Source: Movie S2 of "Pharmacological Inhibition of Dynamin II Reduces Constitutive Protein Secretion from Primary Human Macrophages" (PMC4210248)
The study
The authors use several classes of small-molecule dynamin inhibitors on primary human monocyte-derived macrophages and other cells, and test whether dynamin, a membrane-fission GTPase, has a role in constitutive secretion of apolipoprotein E (apoE) and other proteins.

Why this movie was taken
It is the drug-treated half of a before/after pair. A macrophage transiently transfected with apoE-GFP was filmed untreated (Movie S1), then exposed to 30 µM MiTMAB, which interferes with dynamin recruitment to membranes, and the same cell was filmed again after 15–30 min in the drug (this movie). The single grey channel should be apoE-GFP fluorescence; the paper tracks GFP-positive vesicles in such films. Live confocal imaging (Zeiss LSM 780, 63x water lens, heated stage with CO2), one panel, 70 frames. Recordings are said to last 3–5 min; the frame interval is not stated, and no clock or scale bar is visible in the frames supplied.

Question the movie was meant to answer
How do apoE-GFP-containing vesicles move in a macrophage exposed to MiTMAB, and does this differ from the same cell before the drug?

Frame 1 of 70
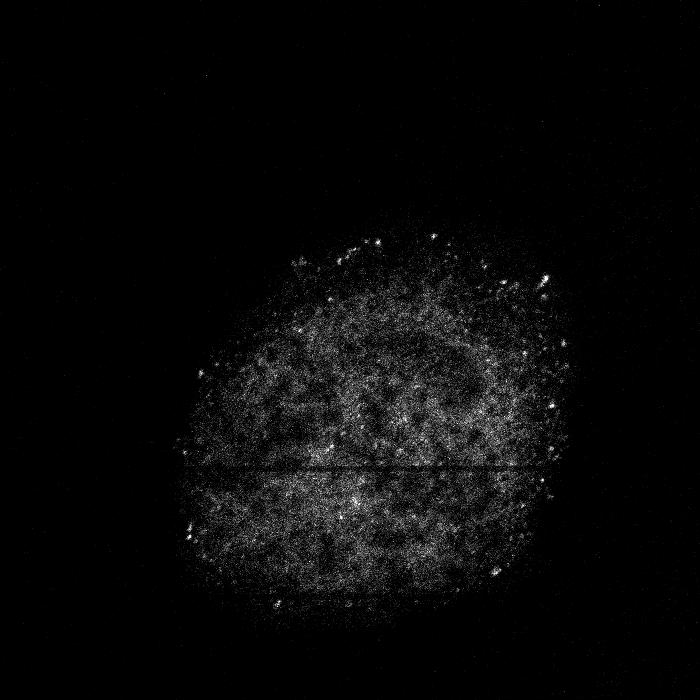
This human macrophage makes and secretes apolipoprotein E all the time, without needing a stimulus. In work on such cells, apoE enters the ER, passes through the Golgi and leaves in small carriers that motors haul along microtubules to the plasma membrane; some apoE is instead degraded, held at the cell surface or taken back up. Dynamin, a GTPase that assembles around membrane necks and cuts them, is best known from endocytosis but has also been implicated in releasing carriers from the Golgi. MiTMAB hinders its recruitment to membranes, so the film asks whether apoE-GFP carriers still form and travel without normal dynamin function.

The cell has already had 15–30 min in the drug. ApoE-GFP fills most of the cell body as a mottled haze, probably ER plus out-of-focus secretory membranes, around a dimmer oval that may be the nucleus. Small bright puncta, likely vesicles or clusters of them, are sparse in the interior and conspicuous along the cell margin. These marginal puncta could be carriers waiting near the plasma membrane, endosomes, or apoE bound at the surface; GFP alone cannot separate these. Nor can one frame show whether they are moving, or whether the drug put them there.

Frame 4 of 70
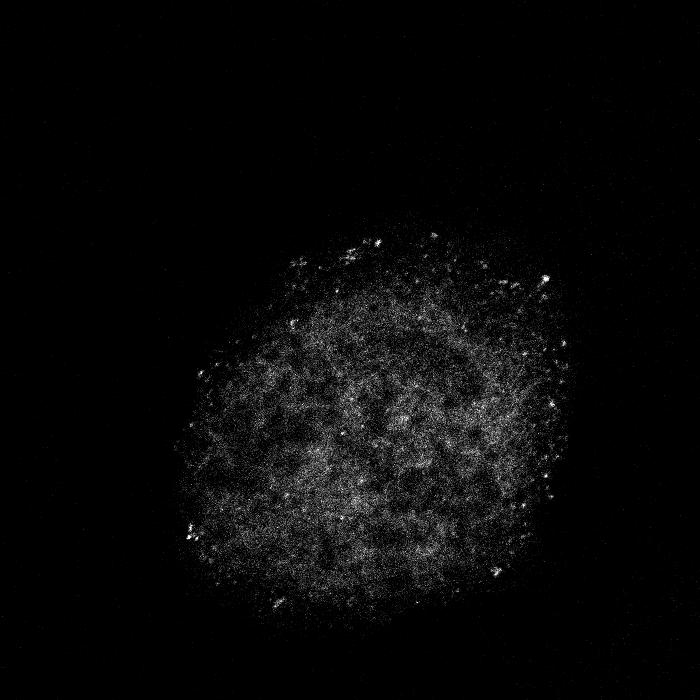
Most apoE-GFP puncta at the cell margin are confined rather than travelling. The brightest ones along the edge hold their places through all four frames, jiggling or changing shape by little more than their own width, and small clusters rearrange locally. If 70 frames span the stated 3–5 min, this is roughly 8–13 s, long enough for a motor-driven carrier to cover several micrometres in other cells. These puncta are therefore probably tethered, docked or surface-bound, though some vesicles pause this long without any drug. One marginal punctum is less fixed and edges outward by about its own width.

Inside, one punctum below the cell centre and several near the centre stay put throughout. The clearest mover is a small spot near the upper edge of the haze, which sits still and then steps along that edge by about a fortieth of the cell's width in frame 4. Some movement probably persists in MiTMAB, but no long directed run is clear yet. Only the untreated film can show whether the drug caused the stillness.

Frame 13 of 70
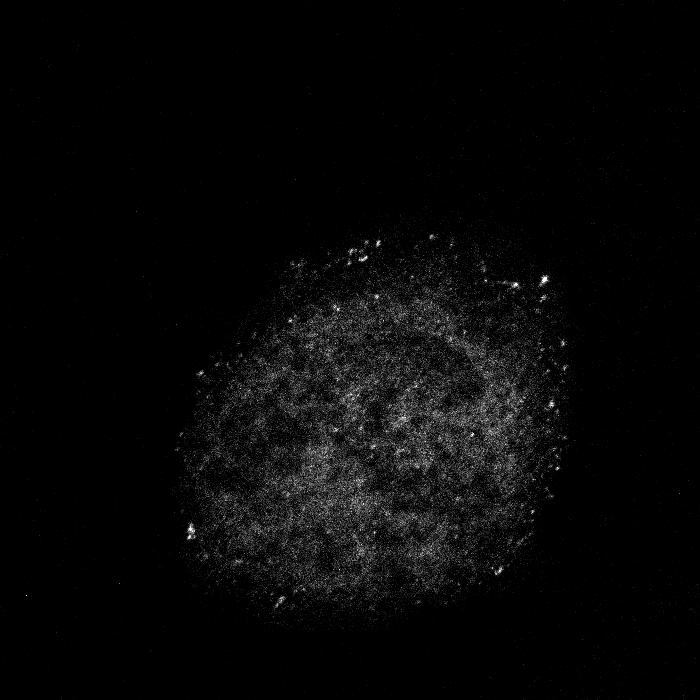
The cell keeps most apoE-GFP puncta at its margin in place: nearly all the brightest ones still occupy their earlier sites, now for another 23–39 s if the stated duration applies. Two others along one side of the margin are not fixed: one advances outward to the cell edge by frame 10 and then stops there, and another starts outward in frames 11–13. Together their short moves look like delivery to the periphery followed by docking.

Transport inside has not stopped either. A punctum along the upper edge of the haze steps the same way in almost every frame, covering about a tenth of the cell's width. It is slow, but sustained enough to suggest a motor on a track. A second punctum moves along the same edge behind it from about frame 10, so the two may share a path. Two other puncta that became visible near the centre stay put, whereas the one below the centre fades, having left the focal plane or lost its cargo.

Near the brightest marginal punctum, a thin streak now ends in a bright spot. It could be a membrane tubule, as dynamin inhibition produces in some other cells, or a vesicle smeared by fast motion during scanning; one frame cannot decide.

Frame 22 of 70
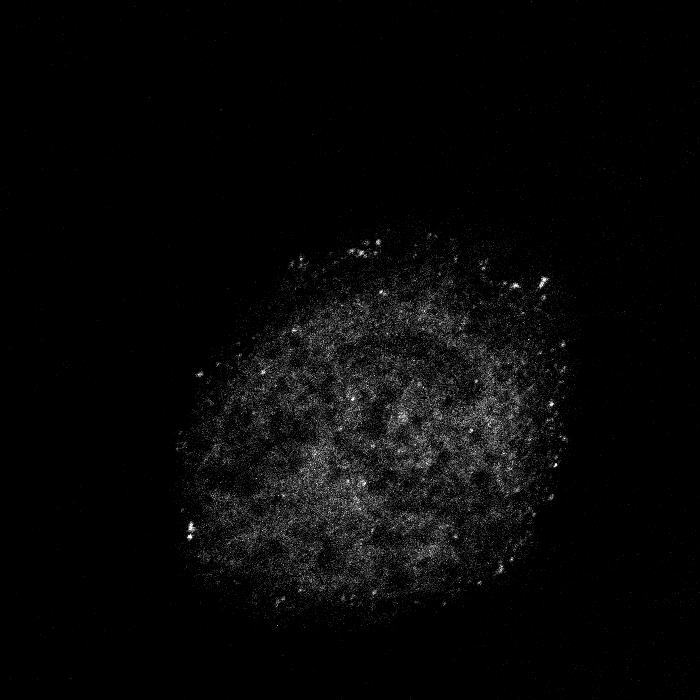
The cell still anchors most marginal apoE-GFP puncta: the brightest ones now stay within about their own width for roughly 55–90 s in total, if the stated duration applies. The punctum that began moving outward settles at a new site on the edge by about frame 17 and holds there, so a short move can end in anchoring. Inside, a punctum right of centre and one nearer the middle hold position, and another below centre brightens partway through and then stays put. Residence is therefore not unique to the margin. These vesicles may be tethered, waiting for motor engagement, or part of stationary endosomes.

Movement continues in places. Near the upper edge of the haze, the vesicle that had been advancing pauses through about frame 19, while another seems to move out and back over about a twentieth of the cell's width; opposing motors could explain the reversal, but separate vesicles crossing the focal plane could too. A punctum near the lower margin appears by frame 20 and starts outward.

The streak has disappeared while its end spot remains. That weakens the case for a long-lived tubule held by failed fission, though a tubule could have retracted or left the plane.

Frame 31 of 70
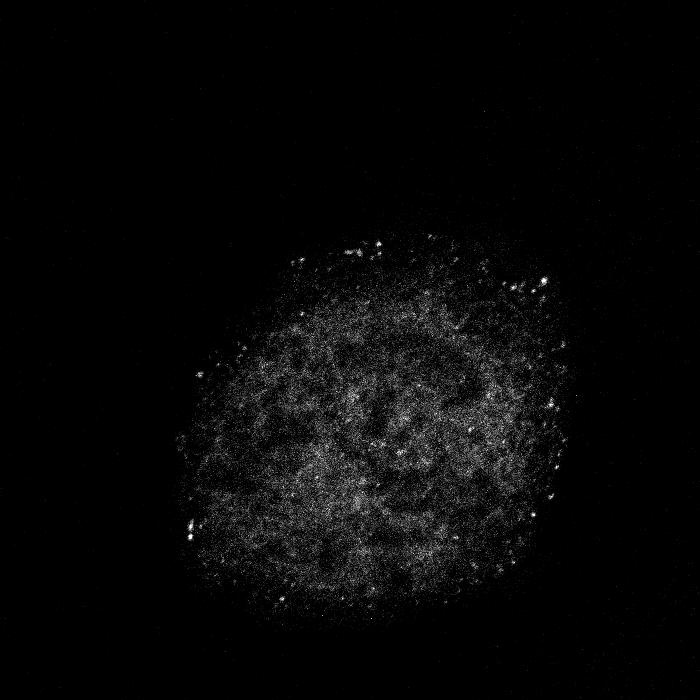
The macrophage still holds most of its apoE-GFP puncta at the margin, now for roughly 80–130 s if the stated duration applies, but its brightest marginal structure now changes shape and divides. It draws out an inward-pointing tail, and from frame 28 a small punctum sits at the tail's tip; by frames 29–31 a dark gap separates the two, by about a twenty-fifth of the cell's width. This could be a vesicle pulling free of a larger compartment, which would mean separation is still possible in MiTMAB. A tether too thin or dim to see, or a neighbouring vesicle, is not excluded. The bright neighbour beside it meanwhile breaks into a loose cluster.

A punctum near the lower margin is clearly travelling. It runs outward until frame 26, then reverses and comes back inward along the same radial line by about a twenty-fifth of the cell's width. Such a reversal on one path suggests opposing motors on a microtubule, though no microtubule is labelled here.

Elsewhere inside, the punctum right of centre and one toward the lower right margin stay put, while others fade without a visible track, most probably leaving the thin focal plane.

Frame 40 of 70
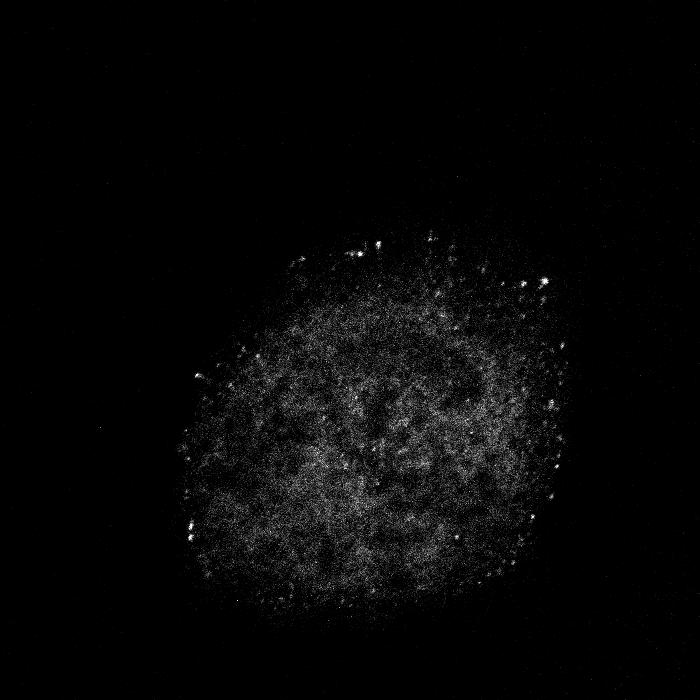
The macrophage keeps its main marginal apoE-GFP puncta in place, now for roughly 100–170 s if the stated duration applies. An interior punctum toward the lower right margin also holds its site throughout. These structures are probably anchored or part of stationary endosomes rather than carriers in transit. Not every site lasts: two formerly bright ones along the lower margin have faded in place by more than bleaching explains, through loss of cargo or a shift out of focus.

The small punctum that had separated from the brightest one stays apart through frame 33 and is gone in frame 34, when the short tail is back. It may have rejoined its parent, so the separation may not have been a completed fission; it could also have left the plane. In the cluster alongside, one spot becomes prominent from frame 33, about a fortieth of the cell's width from its former neighbours, by a short hop, merging, or another vesicle entering focus.

The lower-margin shuttling punctum goes on moving in and out along its line without leaving it. Near the centre, other puncta appear and vanish within a frame or two, and the one right of centre grows faint, so motion through the focal plane or fast runs between frames may go unseen.

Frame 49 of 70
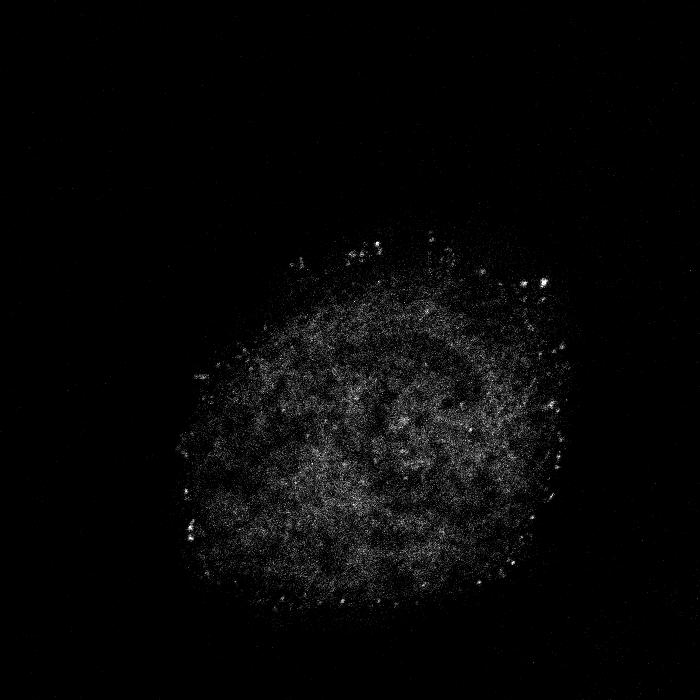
The macrophage still keeps its longest-lived marginal apoE-GFP puncta in place, now for roughly 125–210 s if the stated duration applies. Some of the anchored population does turn over. The interior punctum toward the lower right margin keeps its site but dims from frame 44 and is gone by about frame 48. Fading in place points to sinking out of focus or losing cargo rather than a fast departure. Exocytosis is possible but cannot be identified here, because no spreading flash of GFP is visible.

Right of centre, a punctum is clear again close to the site of the earlier intermittent one. If it is the same vesicle, its blinking reflects small movements in depth while it stays tethered. Beside the dimmer oval, a close pair stands out in frame 46, and single puncta lie at neighbouring spots in frames 44, 45, 47 and 49; one vesicle may be shifting back and forth along the oval's edge.

The lower-margin shuttling punctum moves inward until about frame 46. By frame 48 a spot lies near the margin on the same line, either a faster outward run of about a fifteenth of the cell's width or a second vesicle. At the upper margin a cluster loses its dominant spot without moving away.

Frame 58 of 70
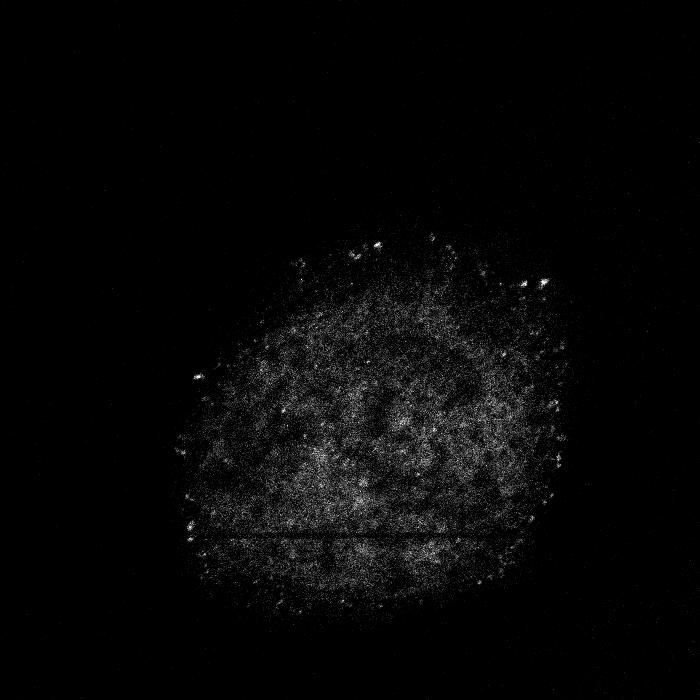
The macrophage now shows its clearest interior run. A punctum that had lingered beside the dimmer oval moves toward the cell centre in almost every frame from about 50 to 57, covering roughly a twelfth of the cell's width, and then stops. Slow, one-way progress like this is probably motor-driven; its inward direction suits an endosomal or retrieval carrier at least as well as one bound for secretion. A second punctum, just below and right of centre, takes short steps up to about frame 53 and then holds. Directed movement therefore persists in MiTMAB, but it is short and ends in a stop.

Most marginal apoE-GFP stays where it was, the brightest punctum now for roughly 150–250 s if the stated duration applies. An opposite marginal site brightens without moving: its faint, drawn-out signal becomes a compact bright punctum by the later frames. A vesicle may have settled back into the focal plane, or more cargo may have reached a fixed site, but no carrier is seen arriving.

The tethered punctum right of centre ends without a visible departure, lost from frame 55 onward. A small patch below centre is prominent from about frame 51 and changes shape locally, probably a stationary endosome or vesicle cluster.

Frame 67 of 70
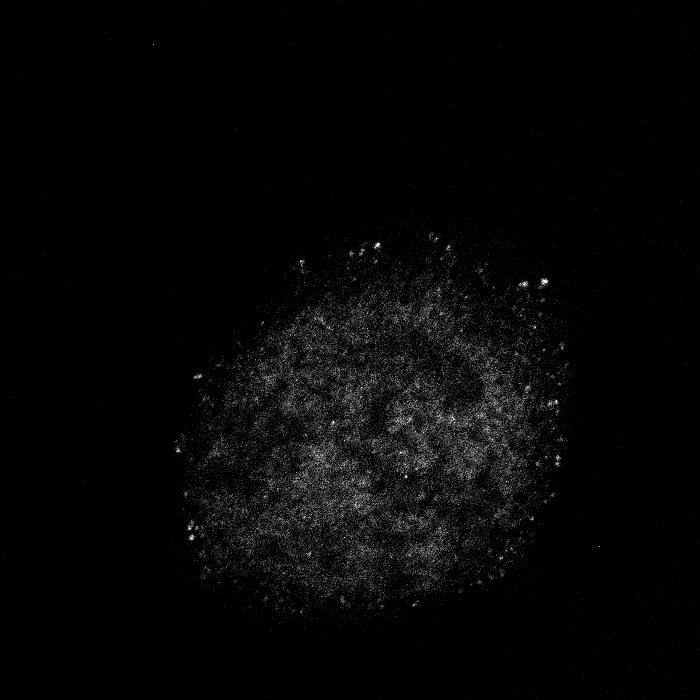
The macrophage still holds apoE-GFP at its long-lived marginal sites, the brightest punctum now for roughly 170–280 s if the stated duration applies. The opposite marginal site that brightened earlier now fluctuates in place, dimmest around frame 63. This favours a vesicle shifting in and out of focus over steady cargo accumulation, though loss of cargo cannot be excluded.

Small movements persist inside. A punctum above the cell centre steps outward by about a twenty-fifth of the cell's width by frame 61, pauses through frame 65, then moves slightly farther the same way and dims by frame 67. Brief motor-driven steps separated by tethering could explain this. Another below centre keeps its site through frame 64, then shifts sideways through frames 65, 66 and 67 by about a fortieth of the cell's width; the successive positions favour one vesicle making a short run. The punctum that had run inward from the dimmer oval stays where it stopped until frame 62 and is then lost from view. The nearby patch becomes less distinct, so its longer-term anchoring is uncertain.

In MiTMAB, residence and short moves that end in a stop thus dominate what is resolved; attributing that to the drug requires the untreated film.

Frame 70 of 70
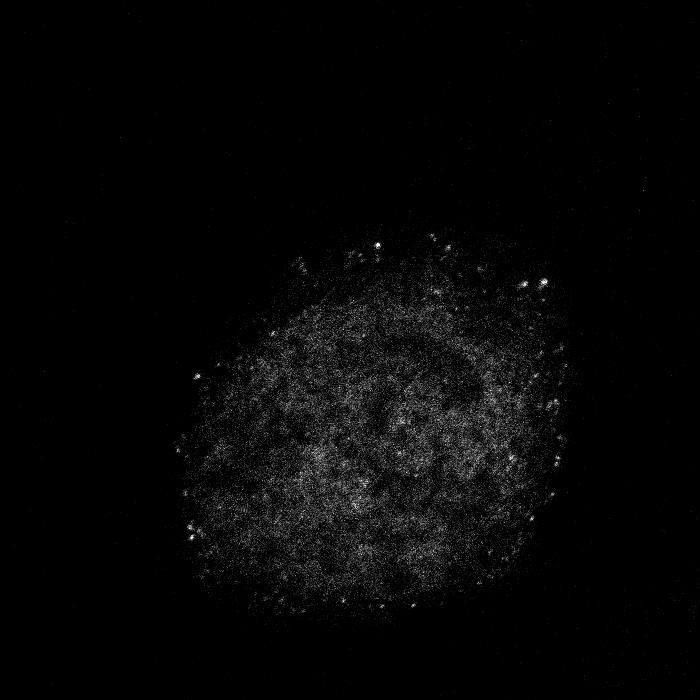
The macrophage ends the film with apoE-GFP still at its long-lived marginal sites. The brightest punctum, and a close pair on the opposite side of the cell, have stayed occupied for essentially the whole 3–5 min recording. Vesicles merely pausing would probably have moved on by then, so tethering or surface binding is the better reading.

Inside, a punctum near the centre fades in place over three frames, most likely sinking out of focus or losing cargo. The spot below centre is missing in frame 68 and reappears in frame 69 about a fortieth of the cell's width away, back beside the site it left shortly before, where it is still dimly visible in frame 70. If it is one vesicle, it made a short excursion and returned, as one on a tether or on a two-way track would. Puncta beside the dimmer oval lie at different spots in frames 68 and 69, and another appears nearer the margin only in frame 70; a fast run could link them, but no track does.

In MiTMAB, then, this cell shows long residence at the margin, flicker, and short or reversing moves. Whether dynamin interference caused this, or reduced secretion, needs the untreated film and secretion measurements.

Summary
Macrophages send apoE constitutively through the ER and Golgi into carriers that motors move toward the plasma membrane. Some apoE is degraded, bound at the surface or taken back up. Dynamin may help cut carriers free, and MiTMAB prevents its recruitment to membranes (PMC8469281).

The cell had been in the drug for 15–30 min. Throughout the film (3–5 min as stated, about 2.6–4.3 s per frame), it kept apoE-GFP in a mottled haze, probably ER and other secretory membranes, and at several fixed marginal sites, including the brightest punctum and a close pair on the opposite side. Other marginal sites turned over: two bright ones along the lower margin faded in place by about frame 40, and two puncta moved outward to the edge in frames 1–17 and then stayed.

Interior puncta stayed for many frames or flickered, but transport did not stop. One vesicle advanced along the haze edge by about a tenth of the cell's width in frames 4–13. Another shuttled in and out along one radial line near the lower margin in frames 20–46. A third moved inward by about a twelfth of the cell's width in frames 50–57 and stopped.

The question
In MiTMAB, most resolved marginal apoE-GFP puncta are confined, while a minority make slow, short or reversing runs. In the same cell before the drug (Movie S1), marginal puncta are far less settled: about a fifth are found again in place ten frames later, against about half in the drug, and about three sites stay occupied for most of the film, against about twenty. Interior puncta show no such difference (about a fifth in both). The other before/after pair, with Dynole-34-2, shows marginal residence rising too, from about a sixth to over a third.

The movies therefore support reduced movement after the drug, chiefly at the margin of this cell. They do not show that dynamin loss was responsible or that release fell. The drug film always comes second, the focal section differs somewhat between films, and their frame intervals are not stated to be equal. Fast runs could fall between frames, and some marginal puncta may be surface-bound apoE.

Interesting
1. Several marginal sites keep apoE-GFP for the whole film. ApoE binds cell-surface heparan sulfate in liver cells (PMC3699494), so these may be extracellular pools; but such fixed sites are few before the drug, so carriers or unfinished endocytic pits that accumulate in the drug are also plausible. Confidence is moderate for residence, low for identity. Test: anti-GFP on unpermeabilised cells, with and without heparinase.

2. The brightest marginal structure grows an inward tail, a small punctum separates from its tip in frames 28–33, and in frame 34 it is gone and the tail is back. It could be a fission that failed or reversed, an unseen thin tether, or a neighbouring vesicle passing through. A streak beside it in frame 13 may be another transient tubule. Confidence is high for the visible gap, low for its meaning. Test: faster imaging with a membrane marker and labelled dynamin.

3. Vesicles use lines repeatedly and in both directions: two follow the upper haze edge in frames 10–13, and one reverses several times on its radial line. Two-way movement suggests opposing motors on microtubules and suits recycling endosomes, which retain and resecrete apoE in liver cells (PMC3251589), as well as secretory carriers. Confidence is moderate for the movement, low for identity. Test: label microtubules and Rab11, and add nocodazole.

